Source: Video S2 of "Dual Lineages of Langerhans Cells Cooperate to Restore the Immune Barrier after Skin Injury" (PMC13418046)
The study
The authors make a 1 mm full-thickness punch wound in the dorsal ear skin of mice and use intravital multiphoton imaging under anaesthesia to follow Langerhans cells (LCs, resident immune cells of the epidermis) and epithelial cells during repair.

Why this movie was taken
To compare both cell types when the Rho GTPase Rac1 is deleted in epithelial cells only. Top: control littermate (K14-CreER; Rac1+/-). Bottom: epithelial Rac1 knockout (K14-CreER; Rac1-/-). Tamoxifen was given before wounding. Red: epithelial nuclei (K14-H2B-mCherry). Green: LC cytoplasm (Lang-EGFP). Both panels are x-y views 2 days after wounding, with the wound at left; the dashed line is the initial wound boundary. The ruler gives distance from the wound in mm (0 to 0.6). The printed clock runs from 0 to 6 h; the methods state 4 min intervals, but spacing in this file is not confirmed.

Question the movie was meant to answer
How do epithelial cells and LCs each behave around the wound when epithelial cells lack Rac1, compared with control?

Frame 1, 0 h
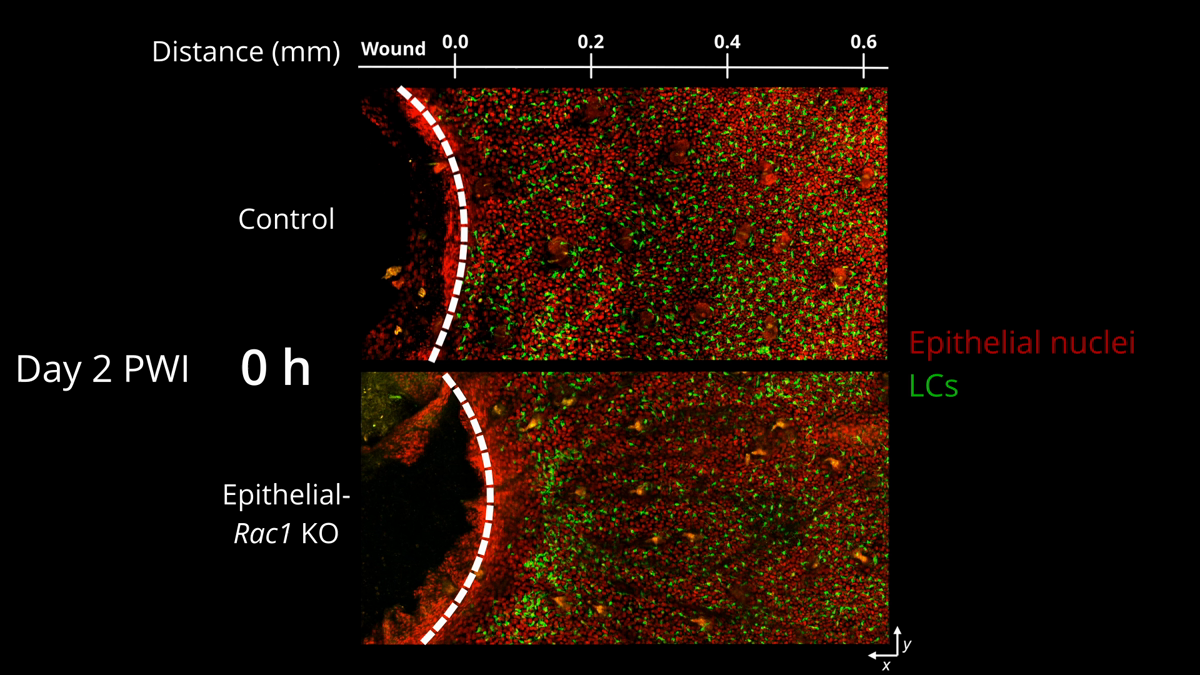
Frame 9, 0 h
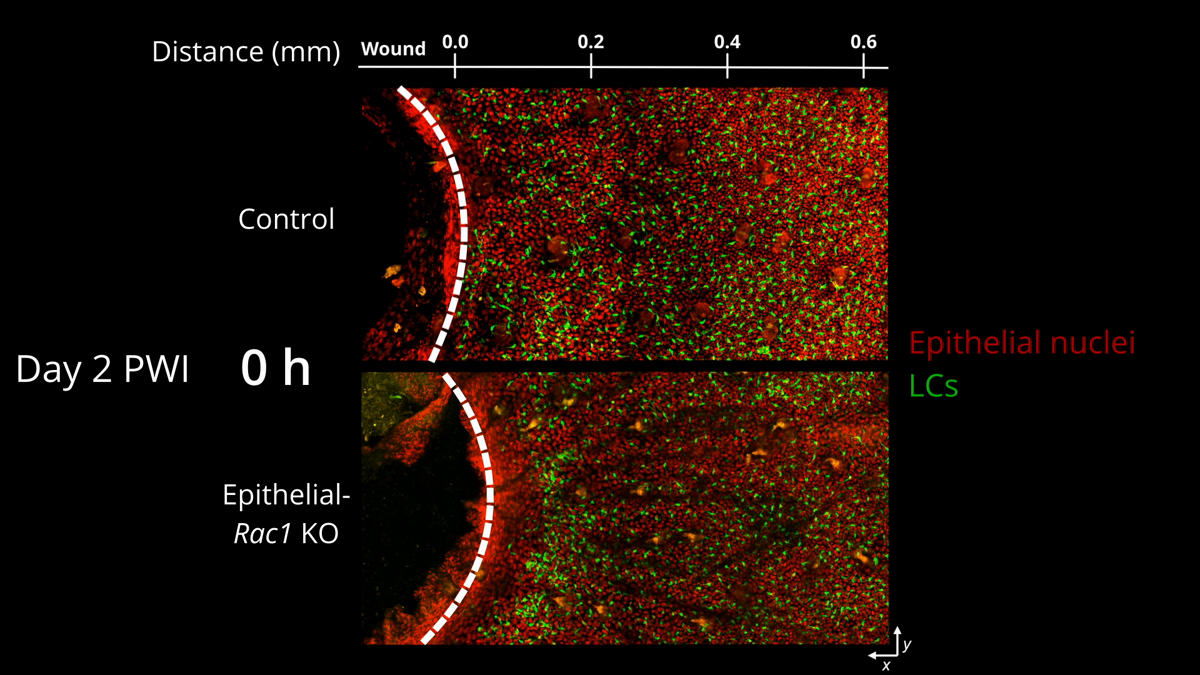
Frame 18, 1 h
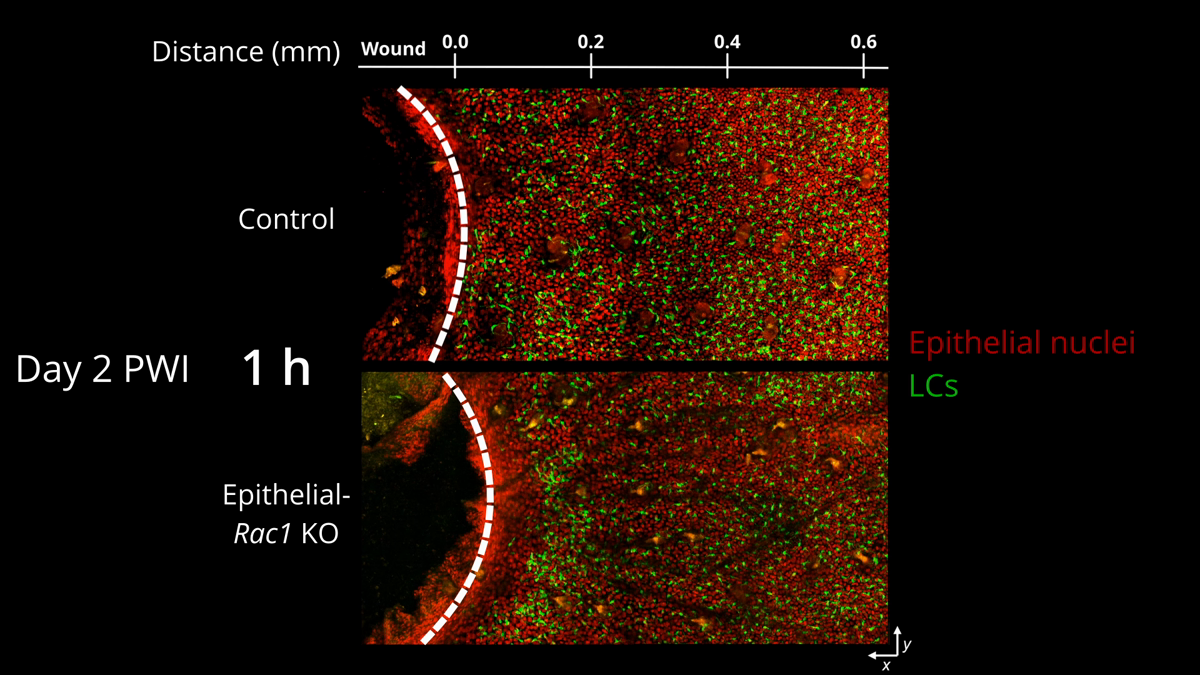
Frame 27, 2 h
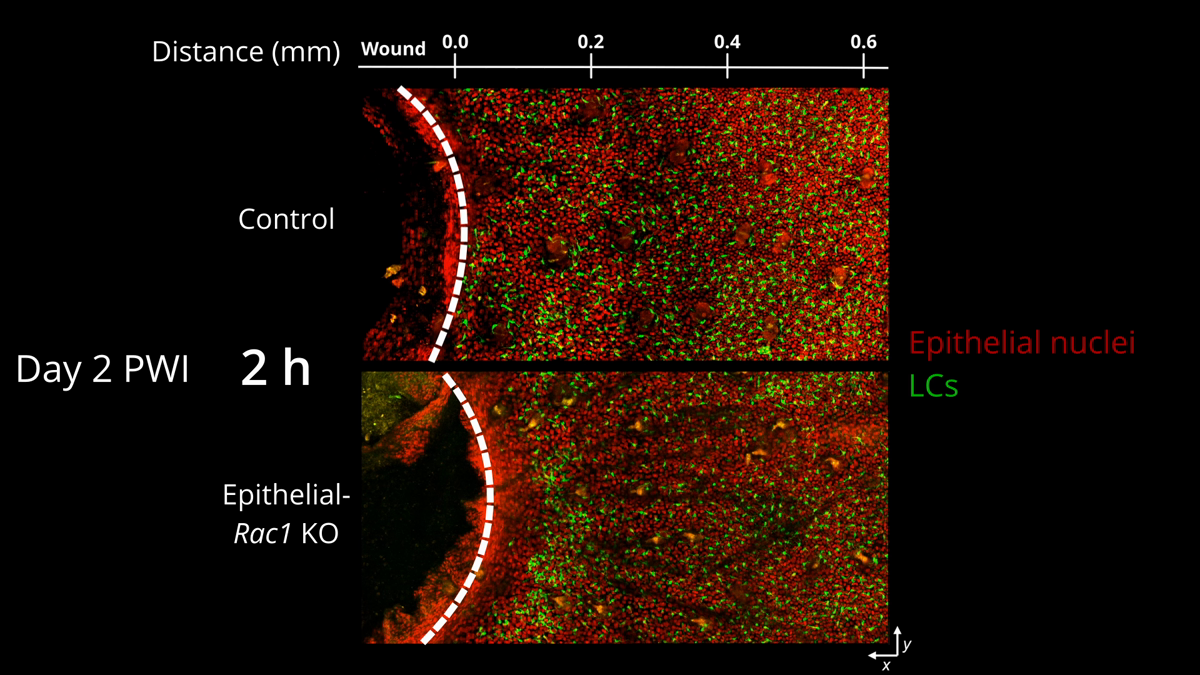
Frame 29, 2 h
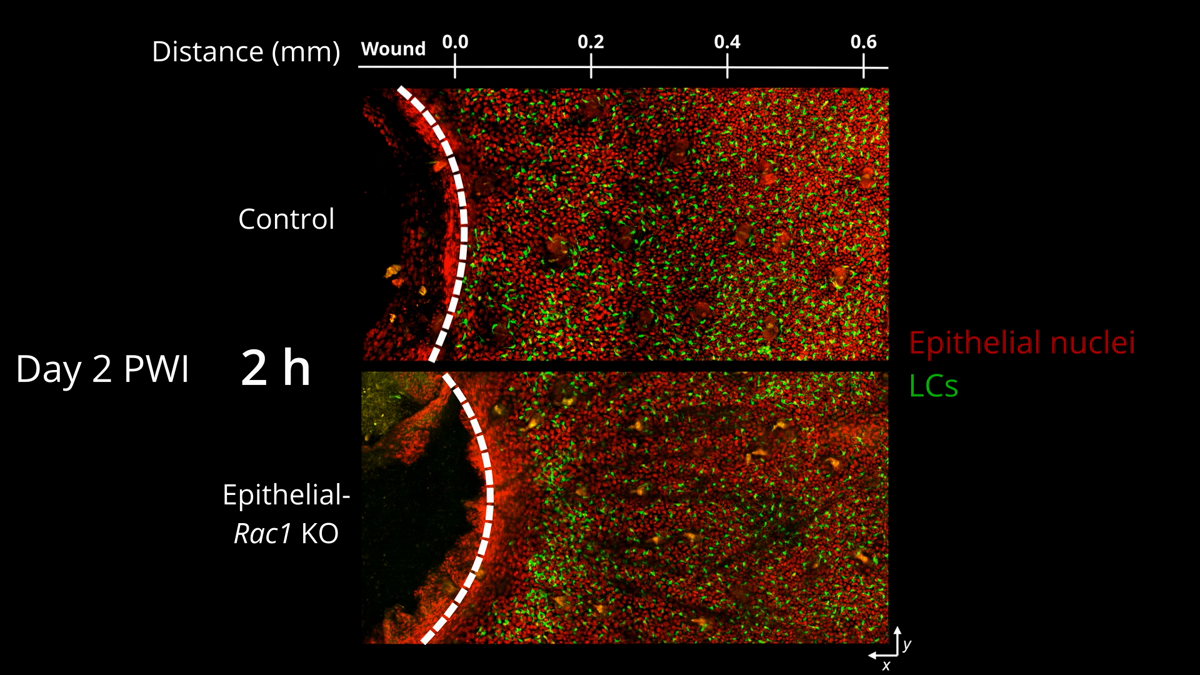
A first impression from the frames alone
Knockout Langerhans cells slip against the keratinocyte flow, so passive transport alone may not explain the crowd. Seen: over 0–6 h, knockout keratinocytes 0.05–0.1 mm back moved in by about 4 µm and the margin by under 1 µm. The knockout Langerhans cells shuffled locally with little net advance. In the control, Langerhans cells moved about 5 µm against about 7 µm for keratinocytes. Inference: a sheet converging on a stalled edge compresses both cell types together, so it should not by itself raise the number of Langerhans cells per keratinocyte. The crowd looks strongly enriched in Langerhans cells without an equally obvious packing of keratinocyte nuclei. Something selective is therefore likely: Langerhans cells held at the border of the dense band, active migration that stops there, local division, or recruitment. Upward loss of keratinocytes into other layers could also change the ratio.

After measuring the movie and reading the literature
Langerhans cells lag nearby keratinocytes outside the wound
In the skin beside two-day-old wounds, 835 of 1,121 tracked immune cells in five recordings moved inward less than the visible skin cells around them, in controls as well as in the Rac1 knockout, but whether they truly slip or just sit in a slower layer could not be tested.

Two limits come first. These movies are flattened, so Langerhans cells (LCs) could not be compared with keratinocytes at their own depth. And inside the new wound epidermis, seen only in S1, LCs did not lag (18/37).

The first reader saw knockout LCs advancing less than nearby keratinocytes, and a crowd that keratinocyte packing did not match. Both are in the pixels.

Knockout nuclei 40-120 um outside the margin moved inward 3-4 um, LCs 0.3-1.3 um. Over 40-300 um, 158/233 knockout LCs lagged the nuclei around them, and 156/244 in the control. The difference between genotypes is not significant. The lag recurs weakly in wild type (96/159) and strongly in DMSO (233/264) and CXCR2-inhibited (192/221) panels: 835/1,121 LCs, one mouse per panel. LCs moved artificially with the sheet gave almost no lag, and patch correlation agreed with tracking.

So the lag is not an effect of losing epithelial Rac1. Nor is it universal: it is absent closest to the control margin (8/20), and within the knockout crowd it is not significant (50/85; CI includes zero). In S1 some LCs just inside the wound outran the keratinocytes, which fits the paper's active migration.

The knockout crowd is selective: LC density about doubles relative to 200-250 um while nuclei rise 1.2-fold. It was there at the first frame and did not grow. Beside it is a rim almost empty of LCs, where keratinocytes slow from 3.8 to 0.5 um. LCs per nucleus over 8-160 um equal the value out to 300 um, so rearrangement is sufficient, though not proven. The same group reports C3-dependent LC enrichment beside identical wounds by 24 h, so the crowd probably formed earlier by a known process. Lag alone does not explain it, because the control lags without a crowd.

The cause of the lag is untested. LCs may be decoupled from the sheet, or sit in an upper, slower layer. The S1 side view shows slower keratinocytes toward the surface, with LCs near the margin not slower at most matched rows, and scratch wounds have static suprabasal cells over moving basal cells. No slow class of nuclei was found. I put layer shear slightly ahead.

The paper plots both displacements separately, by its legends, and I found no subtraction of sheet flow. Its main figures could not be opened. Tracking in the raw z-stacks at matched depth would decide.

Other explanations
1. Layer shear (about 50% as main cause of the lag): LCs ride slower upper layers than the nuclei tracked. For: S1 x-z red drift at 50-150 um is 1.6 um in upper rows and 6-7 um deeper, and green there was equal to or faster than red at most matched rows, which goes against true slip; scratch wounds show moving basal under static suprabasal cells. Against: nuclei sorted by brightness, size or spacing show no slow class; only 10-13% of S5 nuclei are as slow as the median LC. The x-z view is a projection.

2. Passive compression of both cell types as cause of the crowd (about 10%): LCs up 1.9-fold, nuclei 1.2-fold relative to 200-250 um.

3. LC division or recruitment during filming (about 5%): density does not rise. Earlier recruitment cannot be tested.

4. Active attraction before day 2 that stops at the rim: compatible with the preferred account.

5. Tracking, drift or pinning artefact (about 3%): warp test, patch correlation, and the far DMSO zone (LC -1.57, nuclei -1.53 um) argue against.

6. Rac1-specific lag: not supported; KO minus control CI includes zero.

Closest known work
Nearest: PMC13748888 (opened at passages). Same lab, reporters and 1 mm ear wound; LCs enriched within 75 um of the edge at 24 h, reduced in C3 knockout and with pegcetacoplan. This covers the crowd as a kind of event. Left as new: the LC-poor rim with a static band in a Rac1 KO, and the lag relative to nearby nuclei.

PMC7723264 (opened at passages): basal keratinocytes move, suprabasal stay, in scratch wounds. If LCs sit in a slow layer, the lag would be an instance of this. No LCs in the passages returned.

PMC12516128 (opened at passages): zebrafish LCs migrate to scratches and accumulate at the margin; no slip against sheet flow in the passages read.

PMC13418046 is the source. Park et al. 2017 was searched for and not found, so its layer data were not checked.

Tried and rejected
- KO-specific lag: not supported (KO minus control -0.52, CI -1.27 to 0.08).
- Lag as a universal rule: rejected; absent in the S1 wound bed (18/37), S1 80-120 um (6/15) and control 40-80 um (8/20). Far from the wound the control difference is slightly positive, +0.25 um.
- Crowd growth during filming: rejected.
- LCs hidden in the rim by red subtraction or saturation: rejected.
- Tracker bias: tracks of 15+ frames, halves and warp test agree. KO lag is larger in the first half (LC 0.5 vs nuclei 2.35 um) than the second (2.3 vs 2.93).
- S1 x-z depth drift: inconclusive, and near the margin against slip.
- CXCR2 in tissue coordinates: keratinocyte flow is also lower in the drug panel (8.3 vs 15.7 um), so the LC drop cannot be assigned to the drug from this pair; the paper reports no significant epithelial difference in 3 mice.
- LC slope on local nuclear flow: 0.86 control, 0.75 KO, both CIs include 1.

